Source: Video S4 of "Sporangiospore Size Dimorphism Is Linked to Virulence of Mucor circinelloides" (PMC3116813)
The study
The authors compare strains of Mucor circinelloides, a filamentous fungus that can infect people, whose asexual spores (sporangiospores) differ in size. They examine the spores by microscopy, test them in wax moth larvae and mice, and film them with cultured immune cells.

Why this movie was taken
It is one of three films of J774 mouse macrophages with different spores: large, small, or small ones swollen by growth in medium beforehand. This one uses the small spores, not swollen beforehand, probably from the (+) strain NRRL3631 (about 4.7 µm long at rest); the caption does not name the strain. Macrophages were layered in a 6-well plate, the same number of spores was added, and filming began immediately. Single grey-scale transmitted-light view, no fluorescent marker described. Images were taken every 30 s; whether every image is kept in the movie is not stated. No clock or scale bar is visible in the two frames seen.

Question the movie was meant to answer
What happens to small spores and to macrophages when they are kept together, and do spores inside and outside macrophages behave alike or differently?

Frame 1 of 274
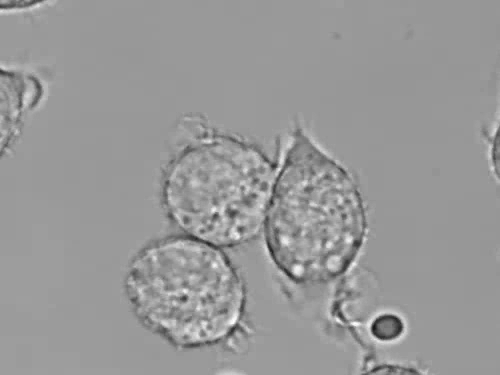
J774 macrophages and small Mucor sporangiospores have just been brought together, and uptake of the one obvious spore has not yet happened. That spore, a compact, smooth-walled oval, lies free in the medium beside thin membrane processes that run between the teardrop-shaped macrophage and a cell below it; whether they already touch its wall is unclear. Its diameter is about a quarter of a macrophage's, which fits a resting spore of about 4.7 µm beside a macrophage of roughly 19 µm, with no visible swelling or germ tube.

The macrophages look intact and active. Several bear ruffles or fine projections, the actin-driven membrane with which such cells sample their surroundings, and the teardrop cell is drawn out to a point, suggesting polarity. Their granules and clear vacuoles are probably lysosomes, endosomes and lipid droplets; none resembles the free spore, so I see no sign of earlier uptake.

In general, macrophages bind a spore through surface receptors, enclose it in a phagosome and fuse that with lysosomes. A Mucor spore in nutrient medium takes up water, swells evenly, then pushes out a germ tube. The experiment sets these two programmes against each other: does a spore that is engulfed before swelling stay dormant, while one left outside germinates?

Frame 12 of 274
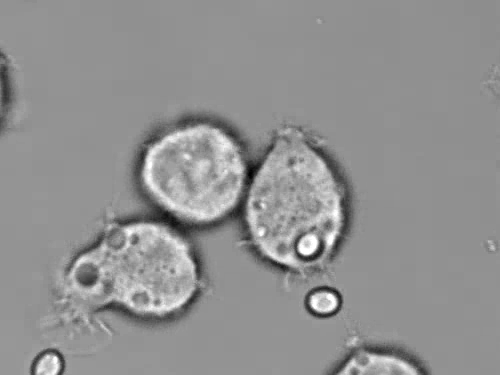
The teardrop-shaped macrophage has taken up a spore, which now lies within its outline at the end that bore the membrane processes and has stayed there as the cell moved and changed shape. The uptake itself is caught early in the interval: looped membrane wraps a spore against that end of the cell like a phagocytic cup, and one image later the spore lies inside, so closing took about a minute or less if every image was kept. This points to a phagosome rather than a spore resting on top. A second spore lies free beside the cup throughout and drifts close to the same cell, so which of the two was the one first seen free is uncertain.

The neighbouring macrophage has gone from round to polarised, pushing out a broad, ruffled protrusion toward another free spore that it has not reached. Actin assembly probably drives this, perhaps steered by spore cues. Round vacuoles in the protrusion may be macropinosomes.

Internal and free spores remain similar in size, without germ tubes; their light-dark reversal is focus, not germination.

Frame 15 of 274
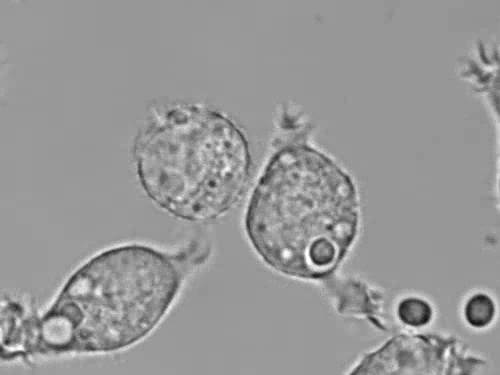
The macrophage that has eaten one spore is reaching for another. At the end holding its phagosome it pushes out a ruffled, probably actin-driven protrusion, starting beside the free spore and lengthening as that spore shifts away. Capture has not happened: the spore still lies outside, close to a ruffling third macrophage, and another free spore has drifted in. One ingested spore evidently does not stop this cell from probing, though chemical attraction remains a guess.

A separate membrane contour partly around the internal spore, seen when near focus, strengthens the case for a fluid-containing phagosome; it says nothing yet about lysosome fusion.

The polarised neighbour elongates and moves its body away from the group behind its ruffled front, while a thin process appears at its opposite end, either trailing membrane or a new protrusion. The spore ahead of it has left view, so its fate is unknown. The large clear vacuole near its front has the opposite contrast to spores, suggesting fluid. Visible spores show neither clear swelling nor germ tubes.

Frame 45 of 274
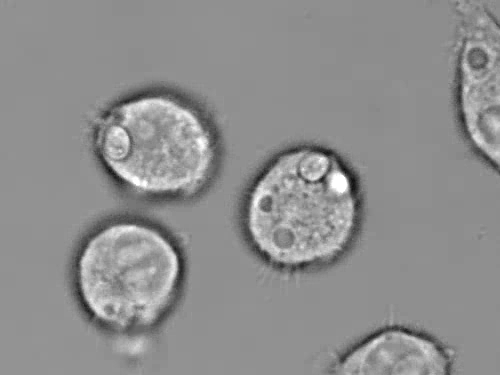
Uptake is now spreading through the group. Three macrophages first reach toward the same pair of free spores: the cell that already holds one, a bottom cell that moves into view with a spore-like body inside it, and one at the edge of the group. The spore-holding cell wins one of the pair, and by about 13 min, if every image was kept, two round bodies lie side by side at that end of it. A first phagosome therefore did not use up its capacity to engulf. It then stretched, ruffled at the opposite end and rounded up, keeping both cargoes together, probably within separate phagosomes.

The round upper macrophage, previously without a spore, lengthened toward a free spore that its lower neighbour had been probing and that another macrophage, entering above, was reaching for with its own ruffles. It took that spore in at its leading end and rounded again, while both rivals withdrew. The macrophage at the edge of the group touched another free spore, but the round body it contains afterwards has the opposite contrast to the spores and is probably a fluid vacuole, so uptake there is not shown.

No free spore remains in view. Ingested spores show no clear swelling or germ tube, but without free ones for comparison, dormancy cannot yet be credited to engulfment. The darker bodies in the two-spore cell are also probably fluid vacuoles.

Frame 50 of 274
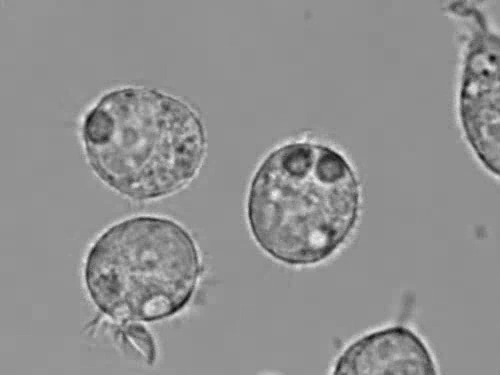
No new uptake is visible, and the macrophages have turned from capture to holding cargo and probing. The upper macrophage keeps its one spore, and its central neighbour its two, against the cell edge. These spores neither swell clearly nor send out germ tubes, which a few minutes at most could hardly test.

The lower macrophage, with no obvious spore, briefly raises ruffles on one side, then largely withdraws them while a folded sheet grows at its base. Actin probably builds and dismantles these membranes with no spore in reach, so probing needs no visible target. Clear vacuoles beneath the sheet may be macropinosomes; their formation was not seen.

A focus change turns spores dark and vacuoles light together, supporting fluid vacuoles in the two-spore cell. By the same test, the ringed body in the elongated macrophage at the edge also behaves like a vacuole. That cell now extends a thin stalk with a ruffled tip.

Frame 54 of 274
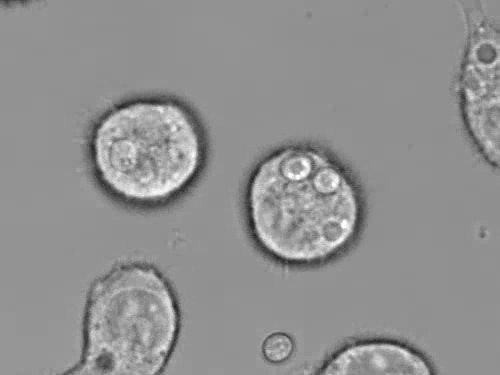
The lower macrophage has switched from local ruffling to polarised migration. Its basal sheet becomes a broad protrusion, and the cell body and nucleus follow it away from the group, leaving a ruffled rear. Actin assembly at the front and myosin contraction behind probably drive this, without any visible spore as target.

In the upper macrophage, the spore shifts inward from the cell edge, mostly early in the interval. In macrophages generally, dynein carries phagosomes inward along microtubules as they mature, but rotation of this rounded cell could look the same. The two-spore cell pushes out a clear, granule-free bulge above its cargo and soon withdraws it, catching nothing; this could be a bleb or a brief lamella. Each of its spores has its own outline, consistent with separate phagosomes.

A free spore drifts in, untouched, restoring the comparison: inside or outside, spores remain similar in size and ungerminated. The edge cell's round body again contrasts like a vacuole, so that cell still shows no ingested spore.

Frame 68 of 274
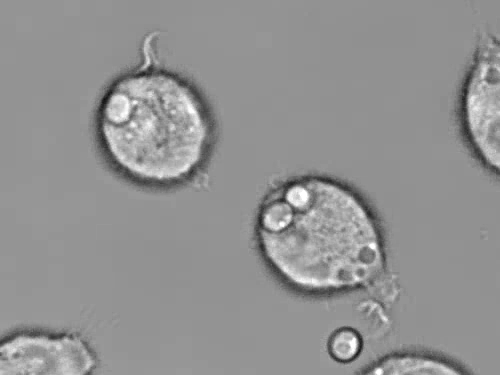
The two-spore macrophage has returned to searching, with its front now opposite its cargo, and it briefly competes with the bottom macrophage for one free spore. Both cells send ruffles into the gap where the spore lies, until their ruffles meet or overlap; the spore comes to rest against the bottom cell and yet slips free, so even contact from two cells does not guarantee capture. The two-spore cell then changes from round to teardrop-shaped, while ruffles shift around its surface and settle into frilled, probably actin-driven folds reaching toward the same spore, which remains uncaptured. Fluid vacuoles gather behind the folds; they may be macropinosomes, though I did not see them form.

The upper macrophage's spore returns to the cell edge, weakening my suggestion of inward transport along microtubules in favour of rotation or wandering. That cell then rapidly raises a slender, curved process, perhaps a membrane fold seen edge-on. The lower macrophage rounded up before ruffling and moving away again, so its migration was intermittent.

Inside or outside, spores still show no clear swelling or germ tubes, so their fates have not diverged.

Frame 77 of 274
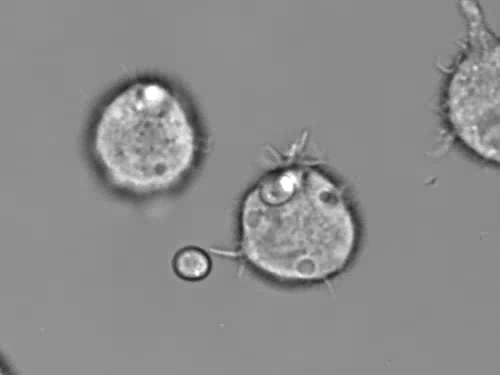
The two-spore macrophage misses one capture and starts another, shifting its probing around its surface. Its ruffled protrusion first lengthens until it lies alongside the free spore. The spore, or one like it, then appears farther off around the cell, and the protrusion shrinks away. Ruffles meanwhile rise and fall on other sides, with no spore beside some of them, so local actin assembly probably explores without a fixed front. Finally, a thin process, a filopodium or a fold seen edge-on, reaches the free spore or nearly so; binding is not certain and uptake has not occurred.

The upper macrophage ruffles as its spore travels along the cell edge to the same end, then rounds up. A blurred bulge at the opposite end comes and largely goes, perhaps a bleb. The spore's path along the edge again favours cell rotation or wandering over inward transport.

The free spore looks marginally larger, but focus could explain that; no spore has a germ tube.

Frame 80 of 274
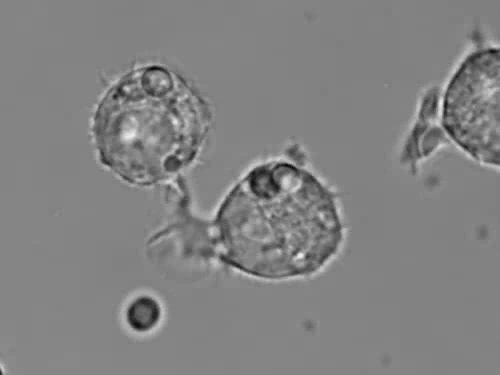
The two-spore macrophage loses its chance at the free spore and redirects its probing. The contacting process gives way to a tapered, ruffled protrusion beside the spore, which then sits progressively farther off, so any binding was too weak to hold it. The protrusion broadens into a thin, probably actin-driven sheet, and a slender strand now links it to the upper macrophage. Either cell could have made that strand; touching is likely, but nothing shows fusion or cargo exchange. Two small fluid vacuoles sit at the sheet's base; one was already near that edge before the sheet spread, so it did not form there. Meanwhile, the stalk-like ruffle above the cargo grows and collapses.

The macrophage at the right raises folds that join into a loop, perhaps a macropinocytic cup, not visibly sealed.

The free spore's slight enlargement does not persist after refocusing, so that hint of swelling was probably optical. Spores inside and outside still lack germ tubes.

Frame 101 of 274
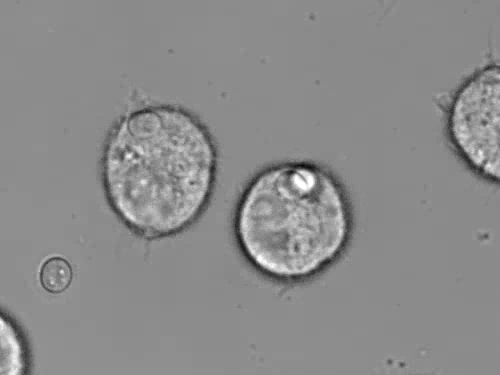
The upper macrophage, still carrying its spore, now takes over the pursuit of the free spore but fails to capture it. It elongates until its ruffled tip reaches or nearly reaches the spore, leaving its phagosome at the rear. The ruffles then extend beside the spore, which escapes, and the cell shortens and rounds up. Adhesion or cup closure probably failed, though drift may have carried the spore away.

The two-spore macrophage withdraws its sheet and rounds up early. The strand had parted cleanly from the upper cell with its forked end on the sheet side, so it was probably the sheet's own ruffle, with no lasting bridge. Its spores then separate along the cell edge and come back together, the best evidence yet for two independent phagosomes.

A macrophage entering the group probably takes another spore. A free spore drifts in ahead of it, its ruffles close around that spore, and within about two minutes a ringed body of the same size lies inside the tip of the cell. The cell then slips from view, so full closure is not proven.

The escaped spore, in sharp focus, ends about a tenth wider than when it first drifted in. That may be the first swelling outside, but it is small. No spore has a germ tube.

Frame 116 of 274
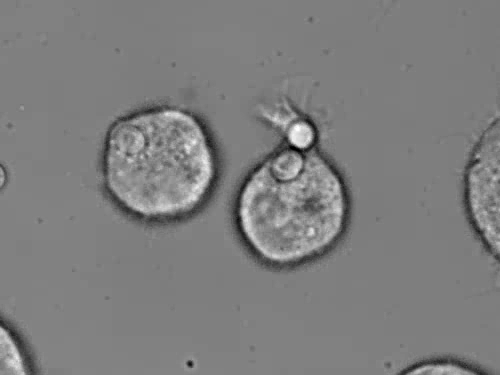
The two-spore macrophage is now separating its cargoes: one spore remains in the cell body while the other moves outward into a narrow-necked protrusion. The spores first overlap at the cell edge and then move side by side. Ruffles and a slender, curved process quickly rise around the outer spore, which ends up beyond the rounded body with ruffled membrane ahead of it. A new actin-driven front has probably pulled its phagosome along. Expulsion is an alternative, since macrophages can release live fungi without dying, but the spore is still attached and full release is not shown. Its contrast stays out of step with the other spores, so it lies at a different height; it may never have been fully enclosed, which weakens my claim of two internal phagosomes.

The upper macrophage keeps its spore at its edge and makes no new capture as the free spore drifts off. Another free spore appears briefly near a ruffling cell, fate unknown. No spore has a germ tube.

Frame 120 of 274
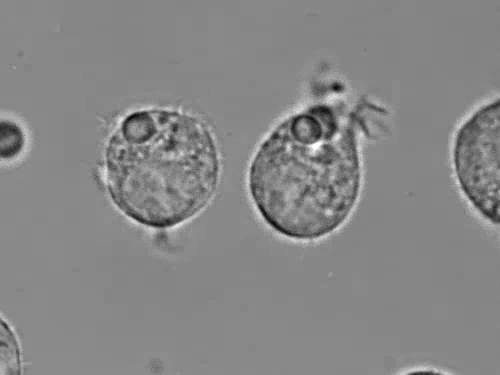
The two-spore macrophage has pulled its outer spore back instead of releasing it, so the expulsion I raised as an alternative did not happen here. It first spreads a broad, thin sheet beyond that spore, then the sheet shrinks to a frill. Next, the narrow neck shortens abruptly and both spores end up overlapping at the cell's edge, with only folded membrane left nearby. Actin assembly probably spread the sheet, and its disassembly with myosin contraction probably drew the protrusion and its cargo back.

The outer spore's contrast now largely matches its partner's, so the earlier mismatch was probably a height difference, and my doubt about its enclosure weakens. Its return with the cell shows firm retention, though a sealed phagosome is still not proven.

The upper macrophage keeps its spore at its edge while short projections come and go. A free spore drifts nearer; it looks larger, but its blurred halo makes defocus as likely as swelling. No spore has a germ tube.

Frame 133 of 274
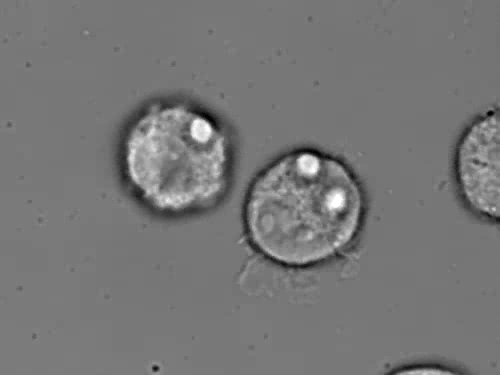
The two-spore macrophage moves its probing to the side opposite its cargo, while keeping both spores. The ruffle beside them first opens into a broad, looped fan, then collapses within a few frames. As the cell rounds up, small projections appear at the far side and become thin, frilled sheets, with no spore in reach. Actin assembly has probably shifted from one membrane region to another, without visible external guidance.

Its spores go from side by side to overlapping, then end clearly apart, both within the cell outline and one well in from the edge. This favours two separate phagosomes and further weakens my doubt that one was never fully enclosed.

The upper macrophage's spore travels along the cell edge without moving toward the centre. The pale probable nucleus stays on the far side, compatible with whole-cell rotation but not proof of it.

The free spore leaves view, so its apparent enlargement stays unresolved. Ingested spores show no sustained swelling or germ tube; their smaller, bright appearance at the end is focus, not shrinkage or digestion.

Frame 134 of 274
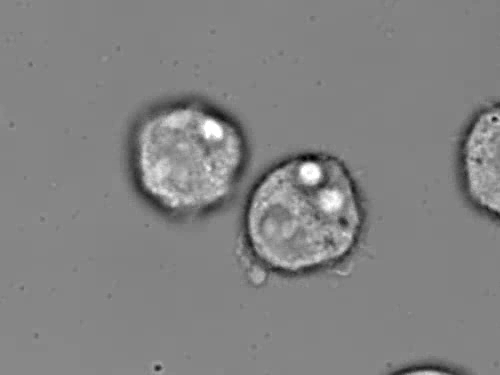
The two-spore macrophage abandons its latest probing within a single frame step. The broad, frilled sheets opposite its cargo are gone, leaving short remnants and a small rounded knob, perhaps a bleb or the folded remains of a sheet. Actin disassembly and membrane retraction probably explain this, and no spore was there to sustain the protrusion. Its two spores stay well inside the cell but sit closer together, again consistent with separate phagosomes. Away from them, a round region holding two pale bodies becomes clearer, probably the nucleus with nucleoli, though vacuoles remain possible.

The upper macrophage shifts toward its neighbour by more than the slight drift of the whole field, without touching it. Its spore keeps its place relative to the cell body, so here the phagosome travels with the cell rather than along its edge. That spore now looks notched; an overlapping vesicle or focus is likelier than germination. No germ tube is visible, and no free spore is clearly present for comparison.

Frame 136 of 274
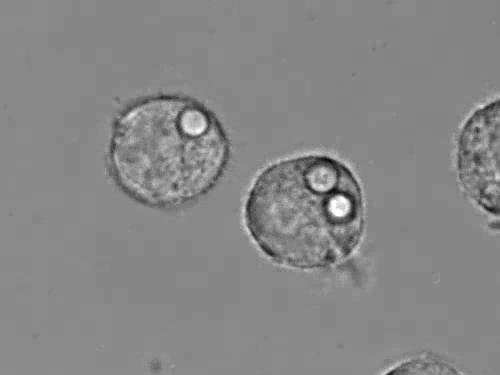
Both spore-bearing macrophages have settled into a rounded, holding state, and the upper one backs away from its neighbour. It shifts by roughly a sixth of its diameter, mostly in the first frame step, while the two-spore cell barely moves, so its earlier approach was brief and led to no contact. Its spore travels with it, again as cargo carried by the cell.

Sharper focus shows that spore as a smooth, round body, so the notch I noted was not a germ tube but probably optical. It spans about a quarter of the macrophage, as the first free spore did, giving no sign of clear swelling.

The two-spore cell has lost the knob and frills from its surface. Only a blurred membrane tuft remains, beside a small crease on the side nearest the lower macrophage, perhaps a new ruffle at another height. Its spores keep their spacing, each with its own dark rim, and their unequal brightness probably reflects different depths. The probable nucleus has blurred again, so its identity stays open.

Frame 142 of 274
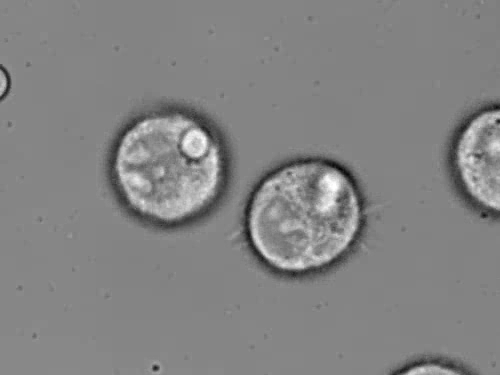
The upper macrophage makes one quick probing cycle on the flank away from its spore. Fine spikes become a ruffle, then a tall tapered protrusion that shrinks to a knob and is no longer visible at the end. Actin assembly followed by disassembly and retraction probably drives this; no spore is visible at its tip. The phagosome stays near the opposite edge, so cargo and probing remain separate.

The two-spore cell folds away its last tuft early. Small round bodies then show nearby, but they are bright when the spores are, so dense granules or lipid droplets fit better than fluid-filled macropinosomes. Fine processes later show at its sides, perhaps filopodia or retraction fibres. Its spores seem to merge only because they blur. A large rounded region with pale internal bodies is clear again, strengthening its reading as nucleus with nucleoli.

A smooth-walled body, probably a free spore, enters at the field's edge. It looks slightly larger than the ingested spores, but is cut off, so swelling is unproven. No germ tube is visible.

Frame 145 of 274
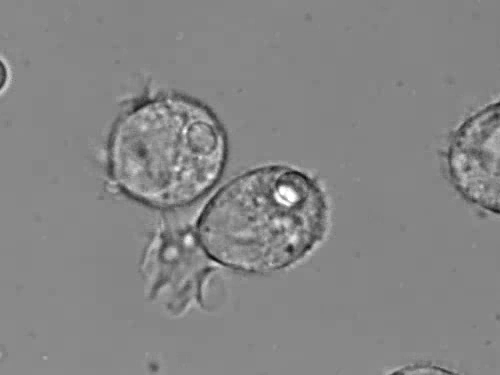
The two-spore macrophage polarises again, building a new front on the side away from its cargo and meeting its neighbour on the way. Curved ruffles first reach into the gap between the cells. The bodies then abut, and within the last frame step a broad, frilled sheet is clear below the upper cell, while the two-spore cell narrows toward it into a teardrop. Actin assembly probably drives this. The sheet most likely belongs to the two-spore cell, though a fold appeared on the upper cell's underside beforehand. Nothing shows fusion or cargo transfer: both outlines stay intact, and the spores stay at the rear, overlapping. Two bright bodies in the sheet may be vesicles. The upper cell raises small ruffles on its far side and keeps its spore.

The free spore, briefly in full view, is round, granular and roughly a fifth wider than the upper cell's spore, across more than one focus. Early swelling outside macrophages is now plausible, but natural size variation could also explain it. No germ tube is visible.

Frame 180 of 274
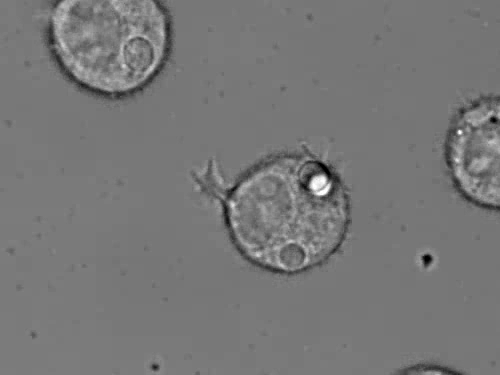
The upper macrophage polarises toward the free spore and migrates about one body diameter away from its neighbour, real movement because debris on the plate stays put. Its ruffles first point at the spore, which slips beyond them and out of view. The cell then stretches the same way, its phagosome riding at the rear, and rounds up. Capture is not shown, and no second spore is evident in the part still visible.

The two-spore cell folds its sheet, spreads another from the same side with its neighbour clear of it, then crumples and withdraws that one too. This supports its ownership of the earlier sheet, and the contact left no bridge. A round vacuole later lies near that edge. Its dark contrast, with no spore seen approaching, suggests fluid, probably a macropinosome, though sealing was not seen. A small forked ruffle then rises elsewhere.

In sharp focus the free spore is about a quarter wider than the upper cell's spore, but it did not clearly enlarge further while in view. It is also wider than any free spore in sharp focus at the start, so early swelling is now likely; no spore has a germ tube.

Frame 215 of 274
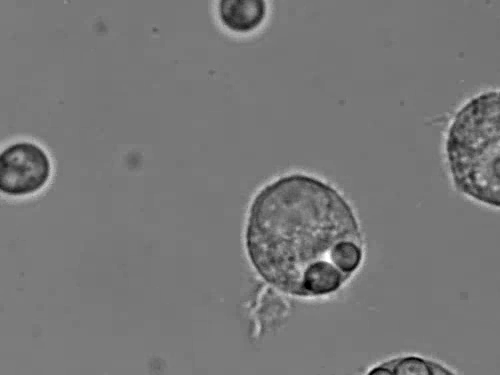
Spores outside the macrophages now differ clearly from those inside. A free spore settled near the top of the group is about 1.4 to 1.5 times as wide as the two-spore cell's cargo in sharp focus, so blur cannot explain it, and another that has just drifted in looks at least as wide. Water-driven swelling is likelier than natural variation, and engulfment probably restrains it; in mouse peritoneal macrophages, free M. circinelloides spores widened by about half while ingested ones hardly changed (PMC10849972). The settled spore arrived already large and changes little in view. No spore has a germ tube.

The upper macrophage stretches and migrates out of view with its spore. The two-spore cell ruffles on several sides, then elongates cargo-first toward the lower macrophage behind a broad, probably actin-driven sheet, and rounds up. The sheet sweeps a small dark particle off the plate, where it had long lain still, and draws it in; a matching dark body then lies beside the spores. This loaded cell can therefore probably still engulf solids.

Its spores separate into side-by-side bodies, one slightly wider than the other. The lower macrophage shows two round bodies of similar size, probably spores taken up out of view.

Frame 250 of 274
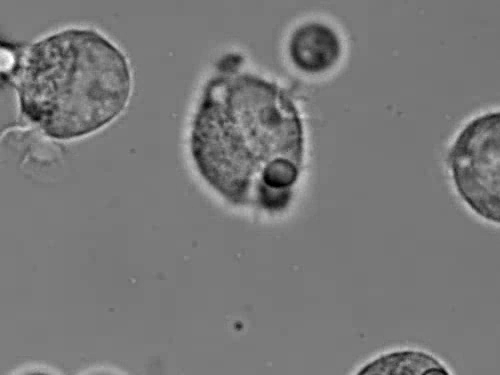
The two-spore macrophage now migrates toward the free spores, but still captures neither. It moves about one body diameter while its neighbours at the edges hardly shift, with both spores riding at the rear. A slender process comes first, then a ruffled, probably actin-driven front that swings from sideways to pointing at the spores. This front finally lengthens into a stalk running past one spore and out of view, then retracts to a knob within a few frames. That spore comes to lie against the flank of the cell for a moment and then moves clear, so plain contact again fails to hold it. The other spore has left view, its fate unknown.

A second macrophage, carrying a round body that is probably an ingested spore, presses against the migrating cell and parts from it, with no bridge left. Its cargo then moves to the far edge of the cell and appears to pass just beyond its outline, still attached there and no longer visible within, perhaps in a protrusion of the kind the two-spore cell once made. Release or an outside spore stuck to the cell cannot yet be excluded.

In sharp focus the free spores are about 1.6 times as wide as ingested ones, one oval and with rounded internal bodies, perhaps vacuoles. That strengthens the case for swelling outside and restraint inside, though still without germ tubes.

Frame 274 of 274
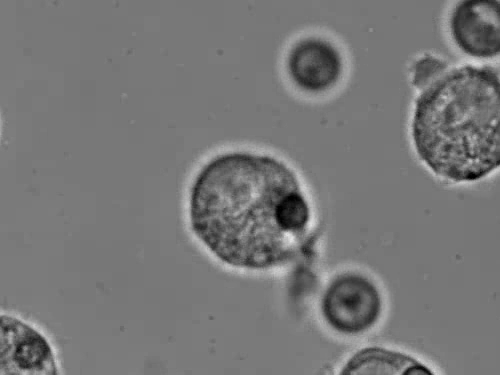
By the end, spores outside have clearly enlarged while those inside remain small, and neither kind has a visible germ tube. In sharp focus, free spores are about 1.6 to 2 times as wide as the two-spore macrophage's cargo, whereas the free spores seen at the start matched the ingested ones in size. That supports swelling outside and restraint in the phagosome, although the settled spore widened very little over this interval.

The two-spore macrophage raises fine spikes, then stretches into a teardrop toward a drifting spore, its cargo at the rear. Two other macrophages, each with a round spore-like body inside, close on the same place; the three cells touch and part again, the spore escapes, and no bridge or cargo transfer is seen. The two-spore cell rounds up and puts out a new, probably actin-driven ruffle beside another free spore. Its cargo now shows as one dark body, probably by overlap, since both were seen shortly before.

One of those two macrophages had its cargo beyond its far edge early on, then shows it well inside again, so this was probably another excursion and return rather than release. A further macrophage extends ruffles almost to the settled spore, then migrates past it. Size may hinder capture, but smaller spores escaped earlier too. The macrophages stay intact and motile.

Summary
Macrophages search with actin-driven ruffles and enclose the spores they capture, while spores left outside swell, probably by taking up water. Times assume every 30 s image was kept. At the start, free and ingested spores matched in size. One macrophage closed a membrane cup around a spore within about a minute (frames 2–3) and held two by 13 min (frame 27); its upper neighbour took one at about 15–17 min (frames 31–35), and an entering macrophage probably took another near 43 min (frames 84–89). The cells kept cycling between ruffling, stretching, migrating and rounding up, often reaching free spores but failing to hold them. Near 57 min (frame 116) the two-spore cell carried one spore out in a protrusion, then pulled it back by 59.5 min. One free spore was about a tenth wider by 50 min (frame 101) than when it arrived. Others were about 1.2 times as wide as ingested ones by 72 min (frame 145), 1.4–1.6 times by 107–125 min (frames 215–250), and 1.6–2 times near the end (frames 250–274). No germ tube appeared, and the macrophages stayed intact and motile.

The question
The movie answers partly. Small spores are readily eaten and the macrophages survive. Inside and outside, spores behave differently: in frames 1 and 54 they are alike, whereas by frame 274 the free ones are far wider and the two-spore cell's cargo keeps roughly its original size. This fits phagosomes restraining swelling, as reported for M. circinelloides in mouse peritoneal macrophages (PMC10849972). It does not show whether ingested spores are dormant, killed or merely delayed, nor whether free spores would germinate. In the companion film of small spores alone, they more than double in width before tubes emerge, so this movie may simply end too soon. Uptake does not always block germination: in the companion films, larger and pre-swollen spores germinate inside macrophages. Most free spores drifted in and out; the two followed for long, one early and one from about 91 min (frame 183), each widened by only about a tenth while in view, so the full course of swelling is pieced together from different spores. Preferential uptake of small spores could contribute. Few cells were seen, and strains cannot be compared.

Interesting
1. Contact often failed after the early captures (frames 57–101, 243–274), and some misses preceded clear swelling. Weak adhesion or drift could explain this, with size or wall changes adding later. A full cell is a weaker explanation, because the two-spore macrophage swept up and probably engulfed a small particle (frames 205–213). I am confident of the misses, not the cause. Test: offer resting spores, swollen spores and beads, tethered or free, to empty and loaded macrophages.

2. One ingested spore moved into a narrow-necked protrusion and returned (frames 116–120), and a second macrophage probably did the same with its cargo (frames 248–256). This could be an aborted expulsion or cargo dragged by a new front; with Cryptococcus, actin assembly around the phagosome opposes expulsion (PMC2920849). The first return is clear; full enclosure is only probable. Test: add a membrane-impermeant spore-wall dye, with a fluorescent macrophage membrane and actin.

3. Spores usually stayed near the cell edge, apparently in separate phagosomes, and often rode at the rear, although the cell once moved cargo-first (by frame 215). This is unexpected, since large bead phagosomes in J774 cells move persistently toward the nucleus within minutes (PMC5719076). Cargo might bias polarity, or phagosome maturation and inward transport might be stalled. I am fairly sure of the position, unsure of its meaning. Test: image LAMP1, a pH sensor, microtubules and centrosome, comparing live and killed spores with beads.

